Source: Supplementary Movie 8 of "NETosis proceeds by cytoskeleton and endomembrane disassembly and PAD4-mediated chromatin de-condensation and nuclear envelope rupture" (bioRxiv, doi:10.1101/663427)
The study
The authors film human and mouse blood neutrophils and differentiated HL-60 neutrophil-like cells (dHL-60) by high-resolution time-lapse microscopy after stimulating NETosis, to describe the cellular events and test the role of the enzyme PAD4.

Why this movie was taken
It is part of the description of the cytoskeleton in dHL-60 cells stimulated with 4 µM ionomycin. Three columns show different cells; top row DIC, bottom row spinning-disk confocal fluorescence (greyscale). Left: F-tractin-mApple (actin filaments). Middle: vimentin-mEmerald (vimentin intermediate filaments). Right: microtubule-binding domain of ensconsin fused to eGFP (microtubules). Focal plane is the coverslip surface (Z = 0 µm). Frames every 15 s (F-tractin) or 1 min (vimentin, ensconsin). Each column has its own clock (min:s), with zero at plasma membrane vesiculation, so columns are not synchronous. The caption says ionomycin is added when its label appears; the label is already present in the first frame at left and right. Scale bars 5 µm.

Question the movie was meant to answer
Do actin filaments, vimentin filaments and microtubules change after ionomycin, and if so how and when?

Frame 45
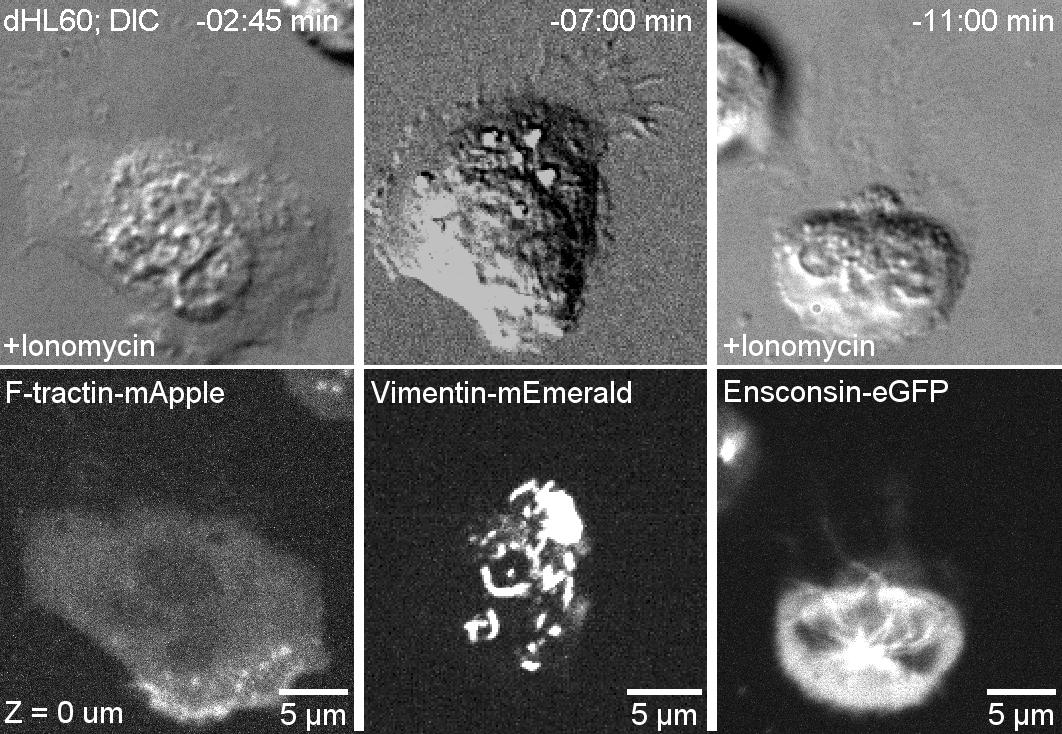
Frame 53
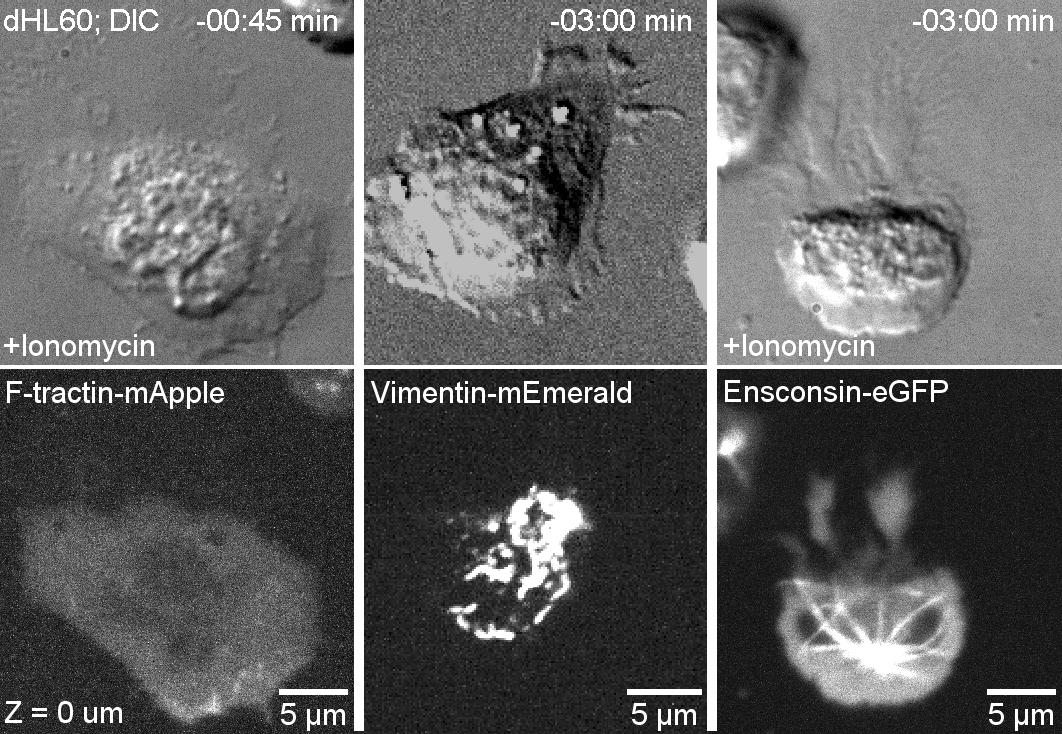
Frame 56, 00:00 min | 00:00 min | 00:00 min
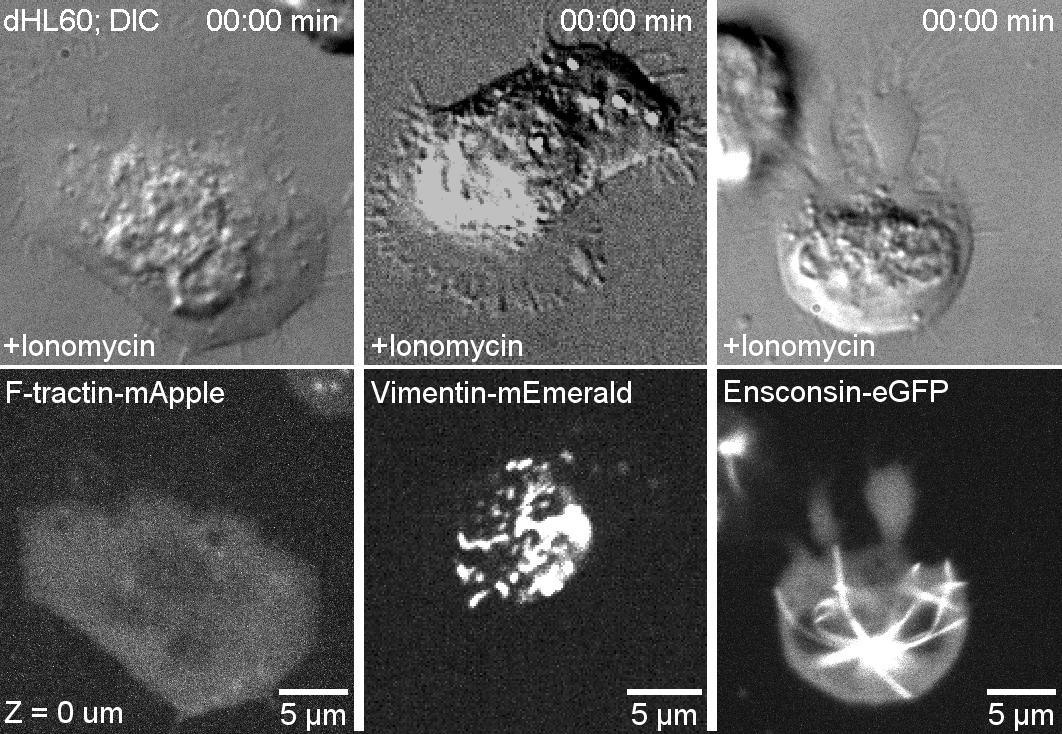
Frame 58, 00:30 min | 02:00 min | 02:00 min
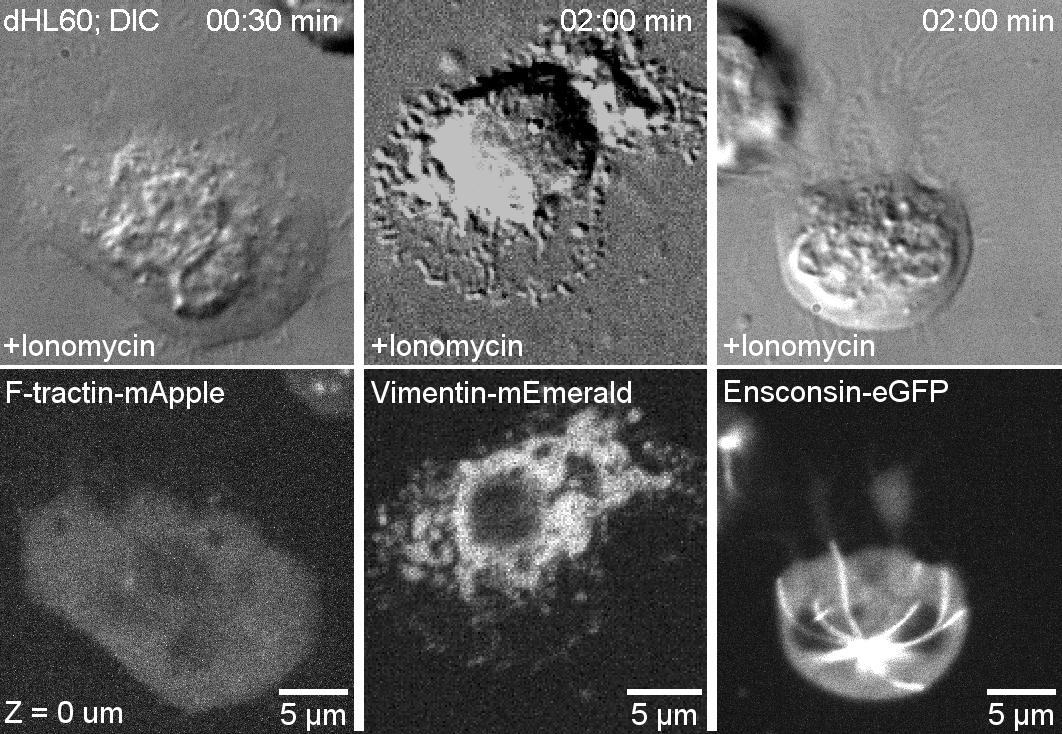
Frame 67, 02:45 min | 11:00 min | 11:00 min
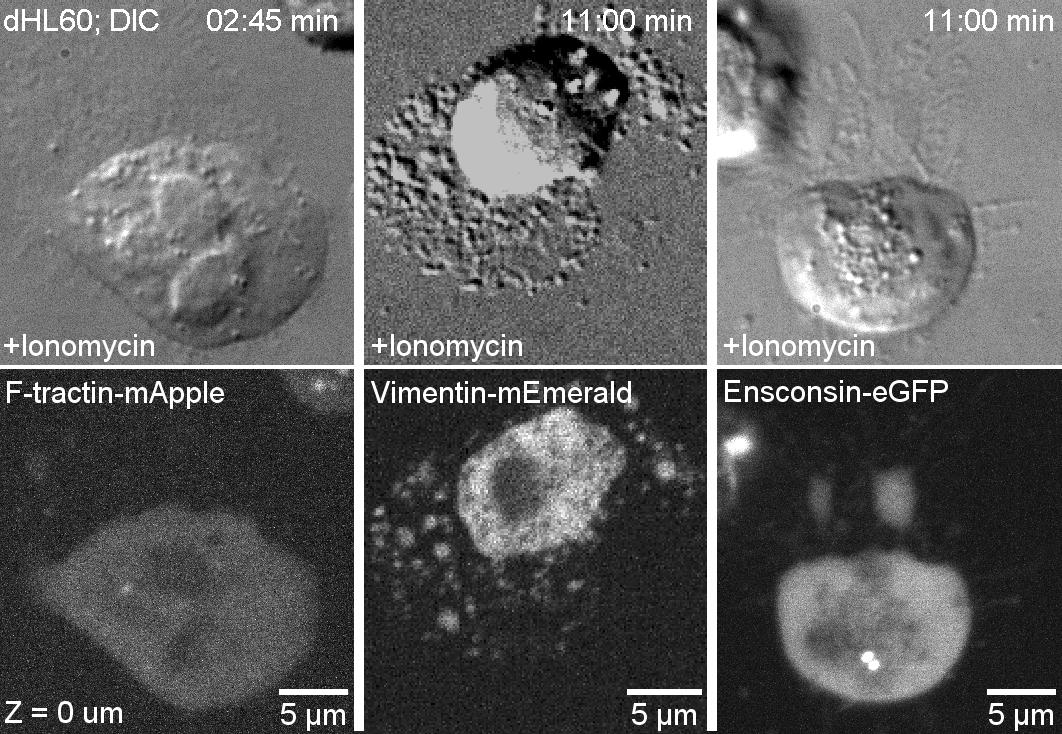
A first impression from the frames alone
Microtubules reorganize into a few thick, straight bundles just before collapse. Seen: near -06:00 only short rays leave the centrosome and haze is high. By -03:00 to 00:00 a sparse set of thick, sharp, fairly straight bundles reaches the margin while cytoplasmic haze falls. One or more bundle tips reach or slightly overshoot the upper margin at 00:00 to 02:00. So the array does not decline steadily: it shortens, re-extends as bundles, then breaks down. Inference: surviving microtubules may be bundled or stabilized, or freed to reach the membrane once cortical actin is gone (actin is lost before vesiculation in a different cell here). Fine microtubules may be lost while a stable subset takes up the released reporter. Ensconsin is a microtubule-binding reporter and could itself promote bundling. A focus shift is a real alternative, because a neighbour's bundle also becomes clear around the same frames.

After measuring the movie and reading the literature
Microtubule rays stand out briefly before collapse
In one neutrophil-like cell, microtubules that had become hard to see in a diffuse glow stood out again for a few minutes as about six sharp rays reaching the cell edge, then vanished within five minutes of the cell shedding membrane vesicles; whether they regrew or only became visible is not settled.

A neutrophil about to release its DNA dismantles its skeleton, and the source paper describes microtubules shrinking from their outer ends back to the centrosome. The single ensconsin-labelled cell of Movie 8 looks less simple, but the decisive tests cannot be run on one plane of one cell, and one that could be run cut against the simplest reading.

At the start the cell holds a resolved array (49 um of detected filament). As it rounds up, filaments become buried in diffuse signal, and at -6 min only 4 um is detected. Over the next six minutes about six rays stand out and reach the margin, peaking at 35 um as vesicles are shed. By 5 min only the centrosome remains. Equally sharp rays pasted into the -6 min frame would have been found.

That earlier frame is not empty: it keeps more fine texture than the filament-free frames afterwards. Blurring the star by 0.22 um gives its filament length and edge sharpness. So existing rays may have come into focus as the cell settled; the footprint does grow and the edge does sharpen. Against focus as the whole answer, frames at -9 and -1 min have equally sharp edges but 5.6 and 30.7 um of filament, and DIC background sharpness is steady.

Haze is the other clue. It falls from 211 to 126 as the rays emerge and returns to 176 as they vanish, with nearly constant total signal. The rebound occurs at constant sharpness, so reporter released from dissolving rays is the likely source. The earlier fall is less clean, because some signal flows into trailing extensions.

The rays are not wider than the original filaments, so thick bundles are not shown. The preceding 'short rays' rest mainly on one frame.

No other resolvable cell shows loss and return (0 of 3). One of three, a human neutrophil with another label, shows arms brightening before shedding, but they pre-exist ionomycin. Both mouse cells lose the array between two frames.

Figure 3D prints the star at -4 and 0 min but skips the preceding minutes, and only the end of disassembly is plotted. Figures S2D and S4C add mouse arrays lost by shedding. The nearest precedent I opened is apoptosis, where microtubules can re-form after actin is lost. What may be new is a brief centrosomal star before NETosis in one cell. Growth, bundling and release by actin loss are untested; Z-stacks with tagged tubulin and EB3 would separate regrowth, rebinding and settling.

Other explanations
1) Focus shift or settling of the cell brings existing rays into the plane, about 30%. For: 3 px blur of f56 gives f50's filament length and edge width; edge width falls from 0.51 to 0.36 um and the dark-hole minimum from 76-125 to 52-68 over f50-56; footprint grows from 110 to about 125 um2. Against: f47 versus f55 at equal edge width; steady DIC background; neighbour rod signal flat at 51-60 over f50-60, an insensitive test. A Z-stack is needed and the movie has only Z = 0.
2) The reporter is displaced and rebinds, about 15%. For: EMTB binding is phosphorylation-sensitive in HeLa (PMC5778756); total signal constant. Against: human PMN arms also brighten with SiR-tubulin, though without a prior loss. Needs a second tubulin label in the same cell; cannot be run.
3) Scaling, bleaching or splicing, about 5%: background 26-29, stable total, frame correlations 0.92-0.96 over f48-58.
Modifier: both probes can stabilise microtubules (EMTB; SiR-tubulin: established knowledge), so surviving rays may be exaggerated.

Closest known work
Nearest: PMC5713361 (opened at passages), review of the apoptotic microtubule network: in irregular-shaped apoptosis microtubules disassemble, actin is lost, then microtubules repolymerise beneath the membrane. Same: loss and return in a dying cell. Differs: caspase-linked, irregular cortical network rather than a brief centrosomal star. Left as new: only a possible, brief, centrosomal version before NETosis, in one cell.
PMC5778756 (opened at passages), HeLa mitotic entry: peripheral microtubules fade as centrosomal ones rise, EMTB leaves microtubules, then polymer is lost abruptly. Same: two-step loss, same probe domain. Differs: mitosis; no bright rays to the cell edge reported in the passages read.
PMC7502743 (opened at passages): authors' reply on early actin loss in NETosis; no microtubule passage returned.
PMC7132277, the published version: not available. PMC5423591: seen in search only.

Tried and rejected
Withdrawn: that f50 is as diffuse as the filament-free f61 (fine contrast 13.9 against 9.5). Simulated defocus came out against a simple reading. Angular-profile widths were unstable because cell edges count as peaks. The first skeleton barely separated frames (51 um at f50, 67 at f56) because it counted haze and edges. Neighbour sharpness was too insensitive as a focus test. Movie 9 measurement failed first on the scale bar and was redone. Movie 17 has no tubulin. Ten searches of titles and abstracts found no report of a pre-collapse star in NETosis.

